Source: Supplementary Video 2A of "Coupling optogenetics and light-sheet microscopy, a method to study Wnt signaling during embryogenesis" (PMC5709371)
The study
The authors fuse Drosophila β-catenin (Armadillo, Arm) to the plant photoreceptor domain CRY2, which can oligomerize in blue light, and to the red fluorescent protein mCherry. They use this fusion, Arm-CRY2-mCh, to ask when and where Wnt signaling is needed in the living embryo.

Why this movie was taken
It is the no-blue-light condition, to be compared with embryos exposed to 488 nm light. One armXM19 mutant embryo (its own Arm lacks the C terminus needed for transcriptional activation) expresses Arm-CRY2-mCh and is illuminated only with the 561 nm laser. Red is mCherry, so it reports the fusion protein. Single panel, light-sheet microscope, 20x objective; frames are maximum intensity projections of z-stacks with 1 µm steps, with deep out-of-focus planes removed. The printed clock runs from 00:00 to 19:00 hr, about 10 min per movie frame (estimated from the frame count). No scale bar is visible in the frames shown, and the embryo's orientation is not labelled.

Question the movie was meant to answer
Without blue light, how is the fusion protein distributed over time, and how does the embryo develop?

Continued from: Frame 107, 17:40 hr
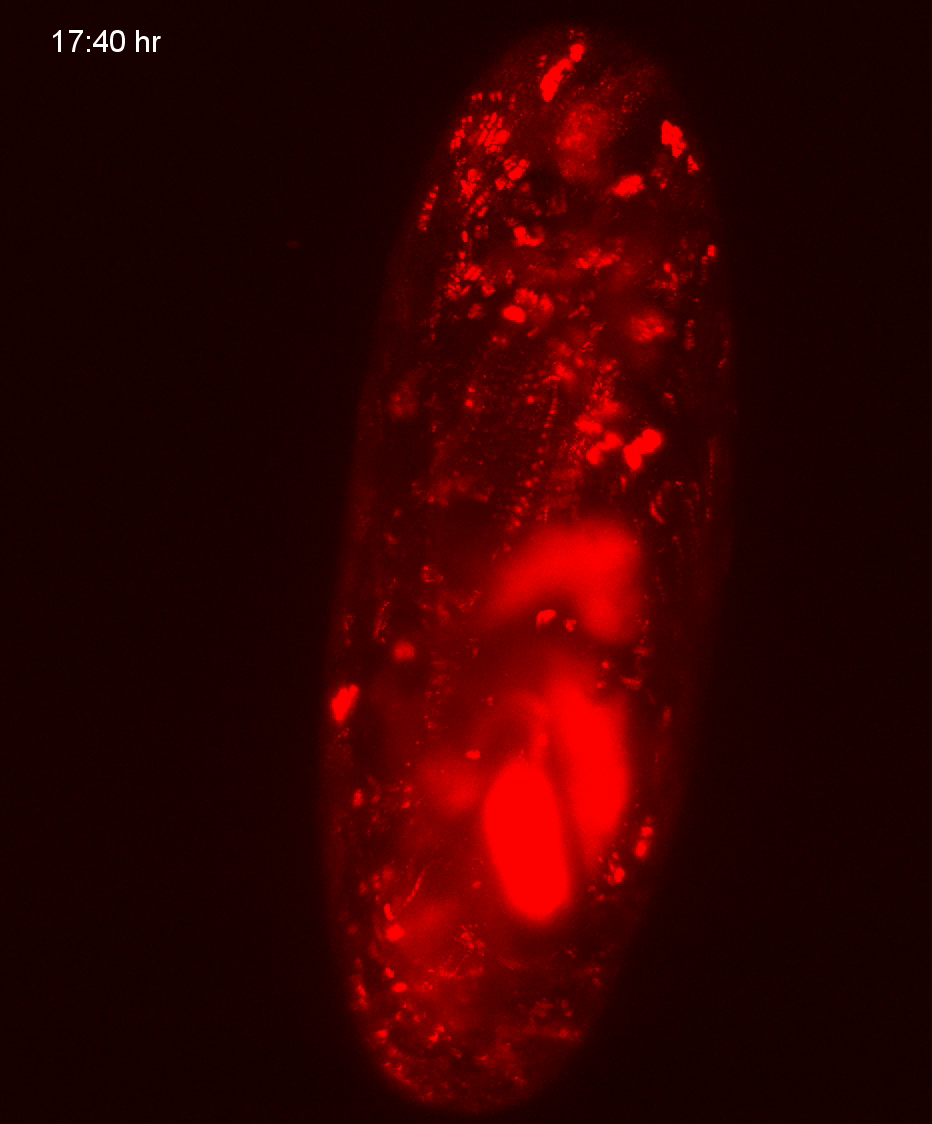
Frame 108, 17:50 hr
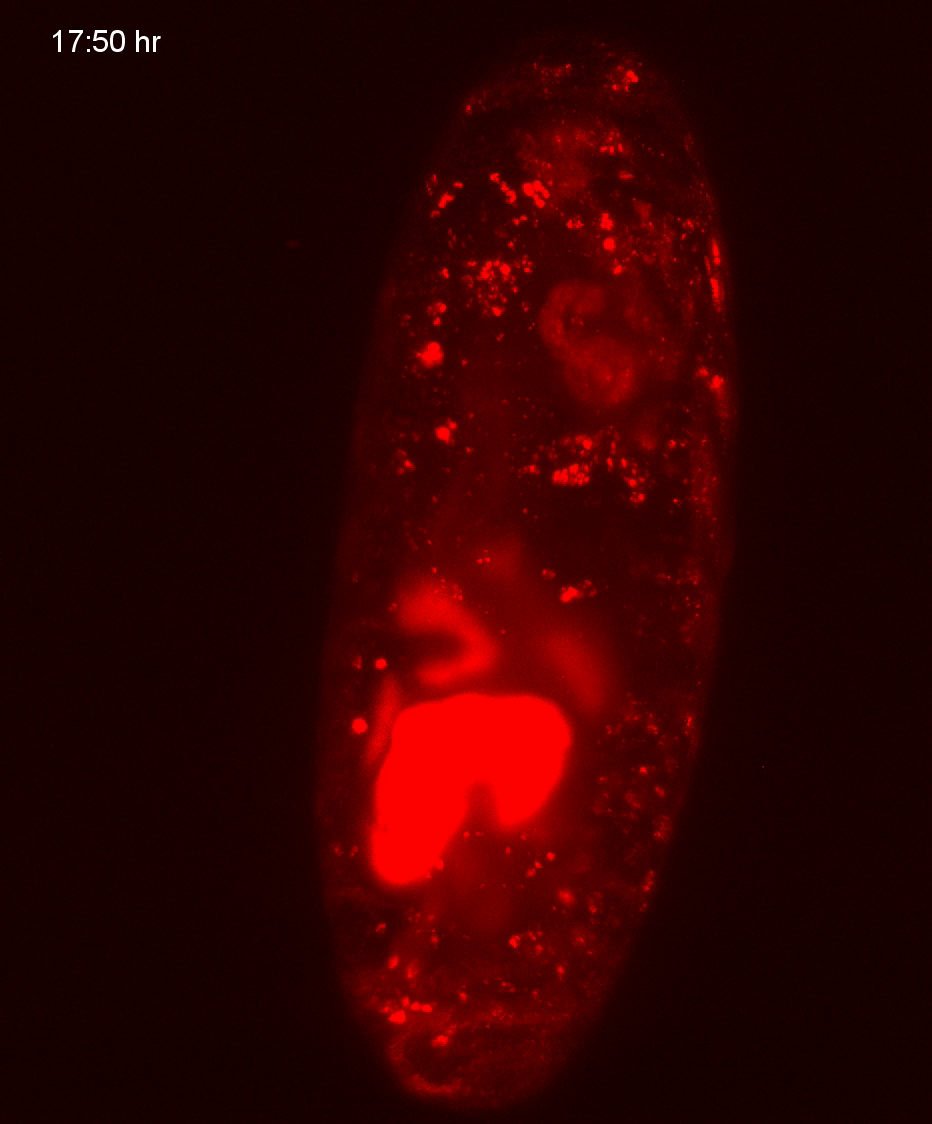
The animal has paused again, and its midgut returns to a form seen before. Most puncta are compact, with only short lengthwise streaks on one flank of the probable head half. The two swollen limbs now join in a sharp-edged horseshoe, while a thinner hooked tube lies just ahead and a faint limb lies on the other side. A dim coil around a dark centre reappears in the probable head half, as it did beside the horseshoe at 17:20. The same three structures lay together in the still animal at 13:20, so the animal has probably rolled back to that posture and these are lasting organs. The coil could be the curled salivary gland, proventriculus or foregut; this remains a guess.

Tight groups of fine grains persist in this stiller view, so some of the clusters I read as motion repeats at 17:40 may be real, perhaps vacuole-filled macrophages or granular fat body. The animal has not hatched, and Arm-CRY2-mCh shows no clear new pattern.

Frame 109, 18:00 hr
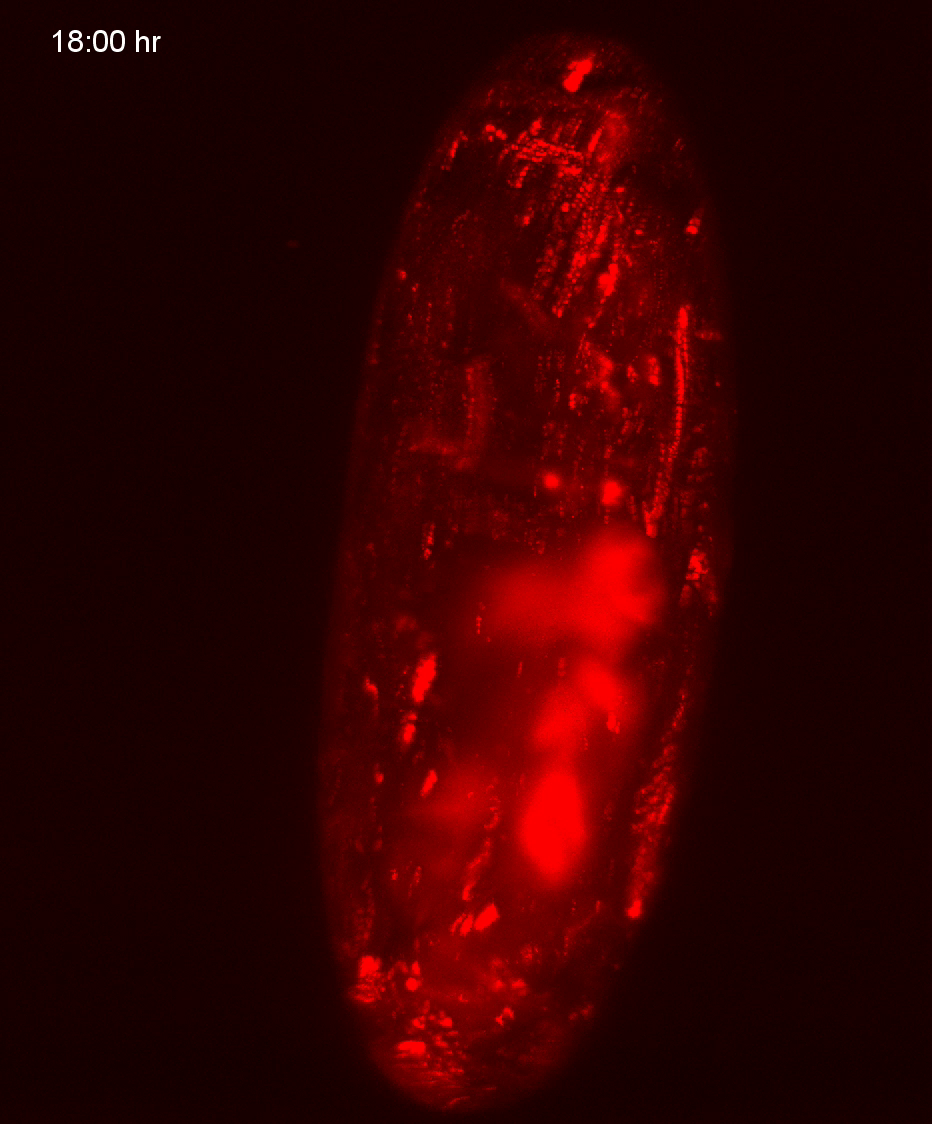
The animal has started another bout of contraction, and its gut has again left the horseshoe posture it held at rest. Puncta now draw out lengthwise along nearly the whole body; one beaded streak on the flank nearest the gut spans about a fifth of body length, roughly 100 µm if the embryo is typical in size. Neighbouring rows in the probable head half share a direction, so tissue is sliding together, as body-wall muscle would drive.

The midgut appears as a chain of dimmer, soft-edged lobes nearer the opposite flank: an oval chamber, smaller pieces and a broad mass in mid-trunk. A similar layout appeared at 17:30, while the horseshoe marked the pauses at 17:20 and 17:50. The animal therefore probably rolls back and forth between recurring postures, moving the gut deeper and blurring it, though peristalsis may add constrictions. The coil is lost, and a faint angular band elsewhere could be the same organ smeared by motion. The animal has not hatched.

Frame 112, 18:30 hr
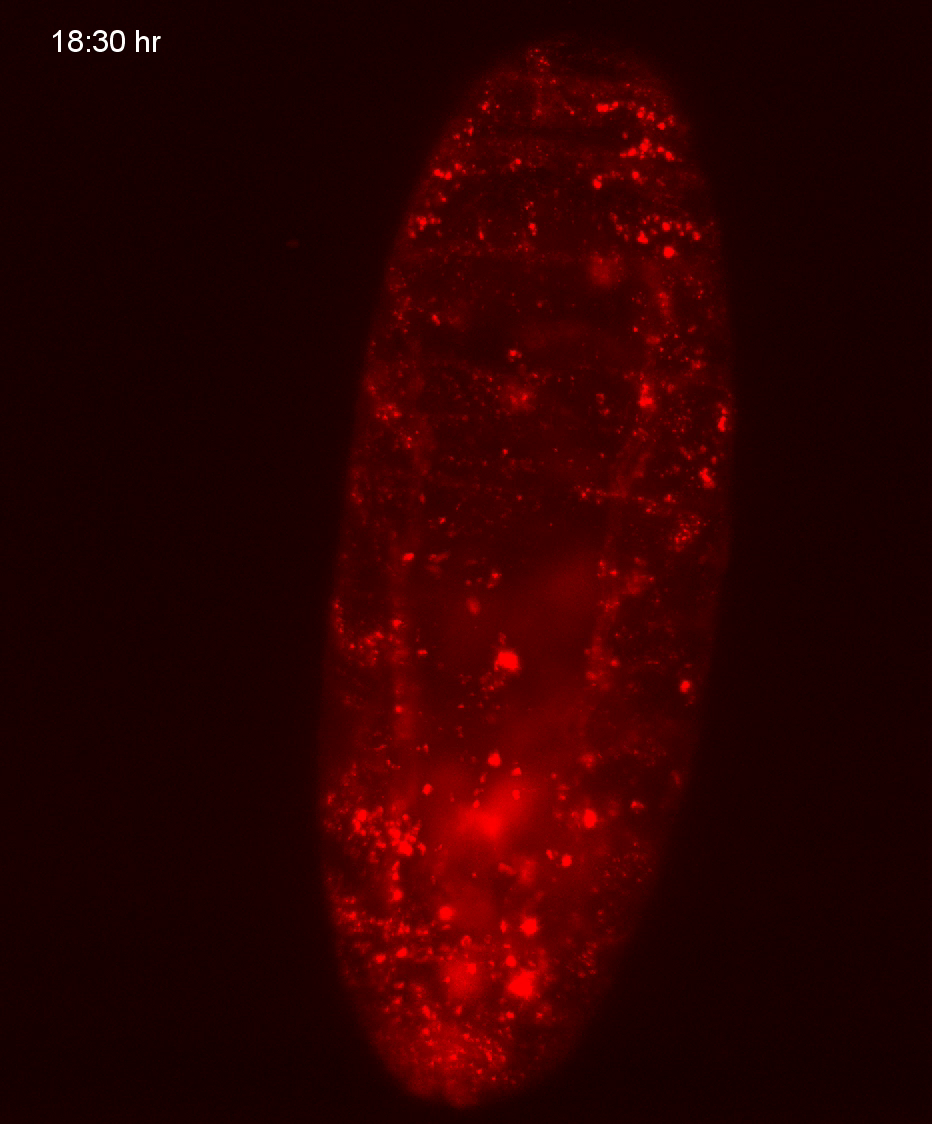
The animal finishes its contraction bout, pauses, and then probably rolls again to a more symmetrical view. Body-wall movement still draws puncta into lengthwise streaks at 18:10, but they are compact at 18:20. In that pause the gut keeps its chain form, with a hooked neck joining the oval chamber to the next lobe, so at least one constriction is real and my 18:00 pairing of horseshoe with rest and chain with movement was too simple. The granular flank streak resolves into a tight cluster of round grains, probably vacuole-filled cells.

By 18:30 most gut signal has gone deep or out of view, leaving a small diffuse patch. Two pale bands now run lengthwise on either side of the midline, probably the paired dorsal tracheal trunks, suggesting a dorsal view. Faint transverse lines about a tenth of body length apart in the probable head half look like segment boundaries or folds, fitting segmentation supported by unclustered fusion, though not proving normal Wnt patterning. The animal has not hatched.

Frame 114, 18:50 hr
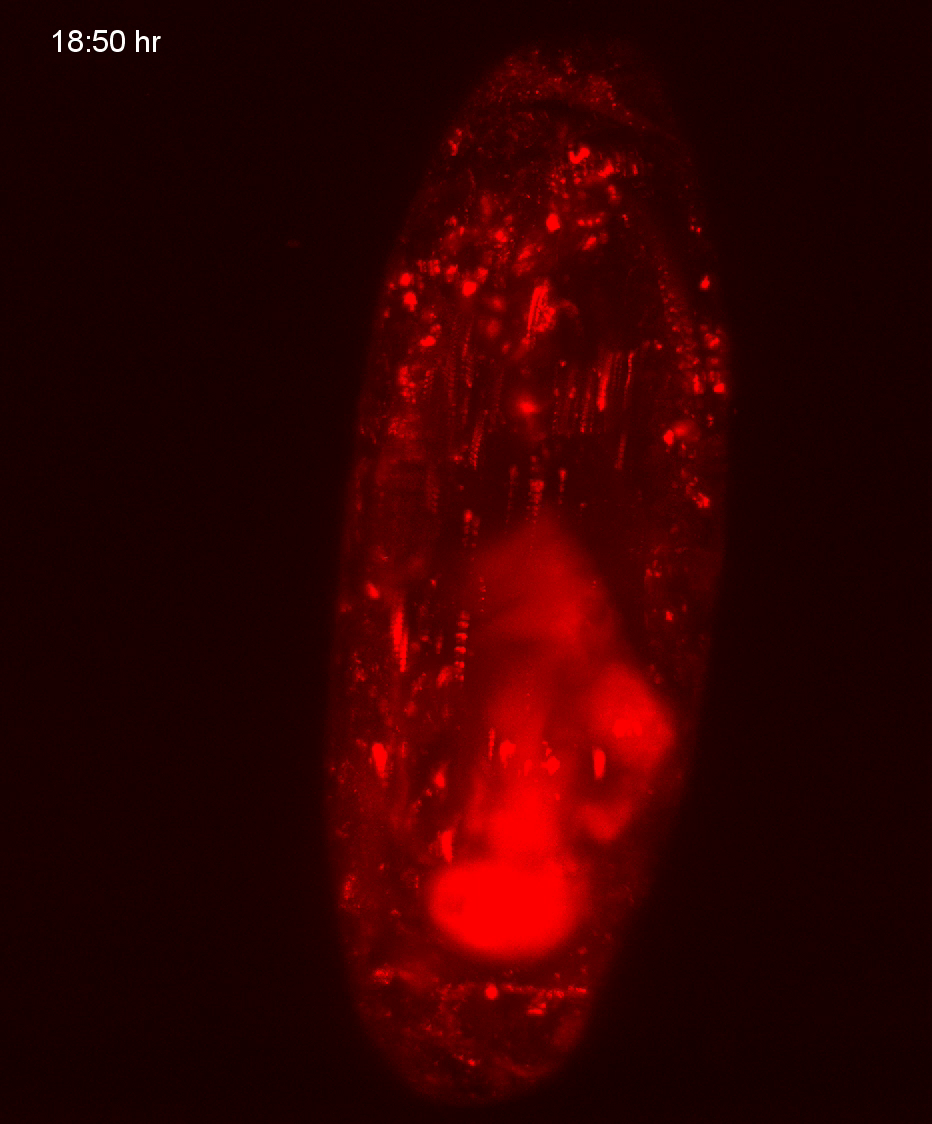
The animal rolls out of its symmetrical view during a pause, then starts another strong contraction bout. At 18:40 its puncta are compact, only one probable tracheal band remains clear, along one flank, and the midgut horseshoe is back at full brightness. That recovery within ten minutes indicates that the gut had only turned away at 18:30. The coil around a dark centre returns with it, now clearly a curved tube, as at 17:20 and 17:50; this strengthens the case for a lasting organ, perhaps the curled salivary gland, proventriculus or foregut.

By 18:50, parallel beaded streaks show body tissue sliding lengthwise. A curved fold crosses the probable head tip, with the bright puncta set back from it, suggesting head retraction. The brightest gut now lies roughly 15% of body length closer to the opposite pole, trailing softer lobes. Body-wall contraction probably pushes the gut along the body cavity, although rolling could expose another chamber and motion could merge folds. The animal has not hatched, and no new Arm-CRY2-mCh pattern appears.

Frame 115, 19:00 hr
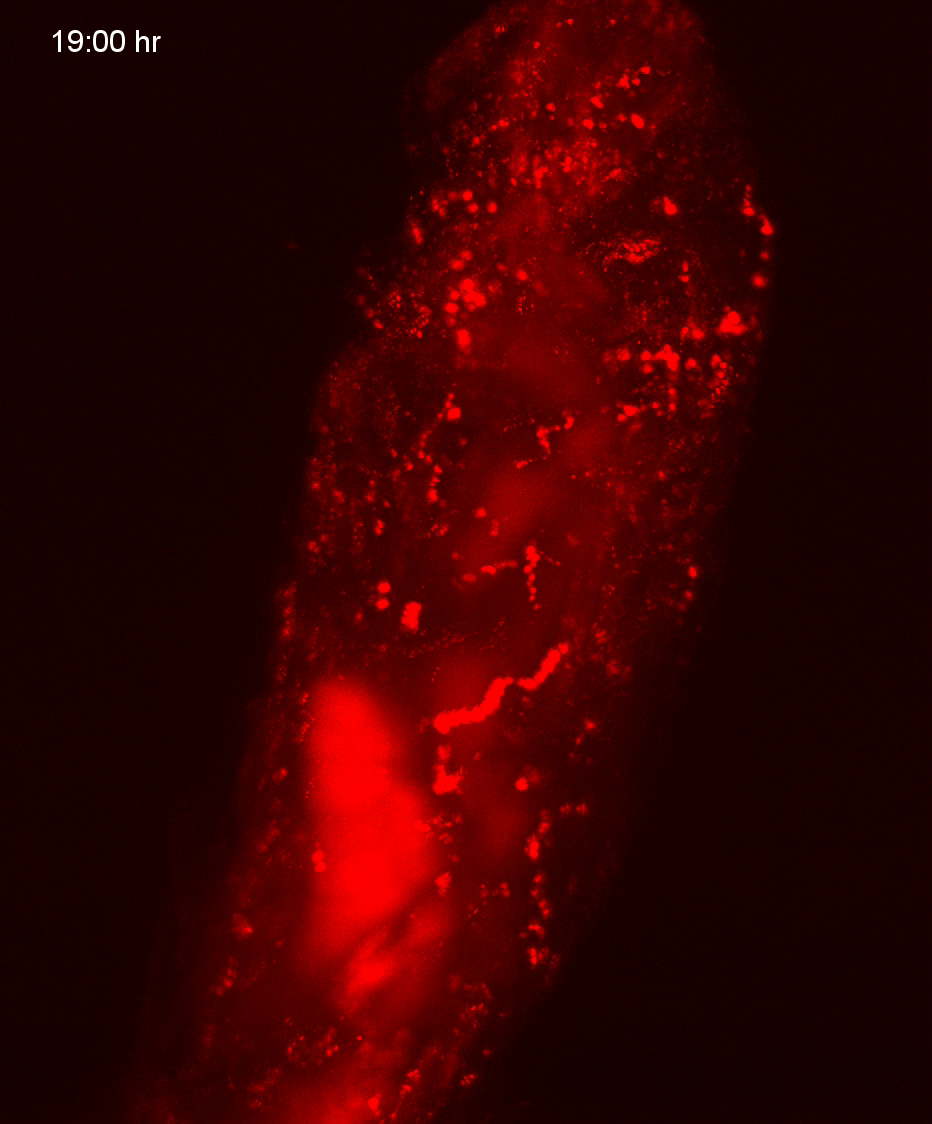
The animal has probably begun hatching, and may already be free of the shell. For 19 hours its body stayed inside one smooth, fixed oval; now it lies obliquely, is notched along one flank and runs out of view at both ends, making it at least a tenth longer than that oval. Drift of an intact egg could tilt it but would not notch or lengthen it, although movement during the stack may exaggerate the length. The notch could be a larval body fold or the rim of a torn membrane.

Puncta that slid lengthwise at 18:50 now trace stepped, oblique and sideways paths, as expected once the shell no longer confines the body. The bright gut has become elongated along one flank, carried and squeezed by this movement.

In wild type, peristaltic muscle waves and mouth-hook tearing drive hatching. Embryos lacking Arm signaling normally die unhatched with disrupted segments, so hatching would be this movie's strongest evidence that unclustered Arm-CRY2-mCh supports development, though cuticle pattern remains unseen.

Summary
Arm holds epithelial cells together at adherens junctions, and where Wingless blocks its degradation it also switches on TCF targets. In this mutant, Arm-CRY2-mCh must supply that second job. At 00:00 the fusion is barely detectable. Until about 01:40 labelled tissue flows coherently away from the posterior pole inside the fixed shell, probably germband retraction seen from the belly. Tissue then converges on a mouth-like opening at the head (01:50–02:10), and puncta accumulate. From 04:50 to 06:50 the midgut appears to constrict into chambers, later forming coils (11:00). Streaked puncta at 08:30 suggest that muscles have begun twitching. After a quiet spell from 12:30 to 13:30, the animal rolls, showing paired dorsal bands by 15:10. From 16:30 to 18:50 contraction bouts alternate with pauses (compact puncta at 17:00, beaded rows at 17:10), and the gut leaves and returns to view. At 19:00 the body lies obliquely, notched and beyond its former outline; in the last frame, 19:10, the field is empty. The animal has probably hatched and left, although a fixed speck also shifts, so the mount may have moved.

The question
The movie answers partly. Development is clearer: the embryo forms a partitioned, coiled gut, moves vigorously and probably hatches (08:30, 17:00–19:10), consistent with an unclustered fusion supporting Wnt signaling. The authors also describe normal development here. Cuticle pattern is not seen, maternal product could contribute, and one embryo cannot establish rescue. mCherry starts dim and diffuse with peripheral patches (00:00); the central haze then rises several-fold, with sparse puncta, and the gut becomes very bright (from 12:50), reaching the display limit. Junctions, nuclei and Wnt stripes are never resolved, so junctional, cytoplasmic and nuclear pools cannot be separated. The companion 488 nm embryo (Video 2B) differs strongly: its puncta are several times denser within about two hours, its midgut shows two large unlooped sacs at 12:27, its body shrinks from one end of the shell, and it is still unhatched at 20:47. That contrast supports light-driven clustering disturbing development, though these are single embryos with different display scaling.

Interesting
First, sparse bright puncta form without blue light, from about 01:40. They may be macrophages or dying cells retaining degradation-resistant mCherry, or light-independent aggregates. I am confident they exist, but not of their identity. Macrophage and lysosome markers, plus an mCherry-only control, would test this.

Second, gut signal climbs steeply from about 12:30, then fades and returns within ten minutes as the animal moves. Posture probably explains the quick changes, with moderate confidence, but not the late rise; yolk autofluorescence alone fits poorly because yolk should be shrinking, so shed fusion or another lumenal fluorophore is possible. Embryos without mCherry, imaged identically from several angles, would separate these.

Third, the gut returns to the same horseshoe with a nearby coil (13:20, 17:20, 17:50, 18:40), and between times to a chain of lobes (16:10, 17:30, 18:20). This could reflect patterned motor activity rolling the animal between preferred postures. I am confident of the movement but not of its rhythm, because ten-minute sampling misses short bouts. Fast imaging with a muscle calcium reporter, with and without silenced motor neurons, would test it.

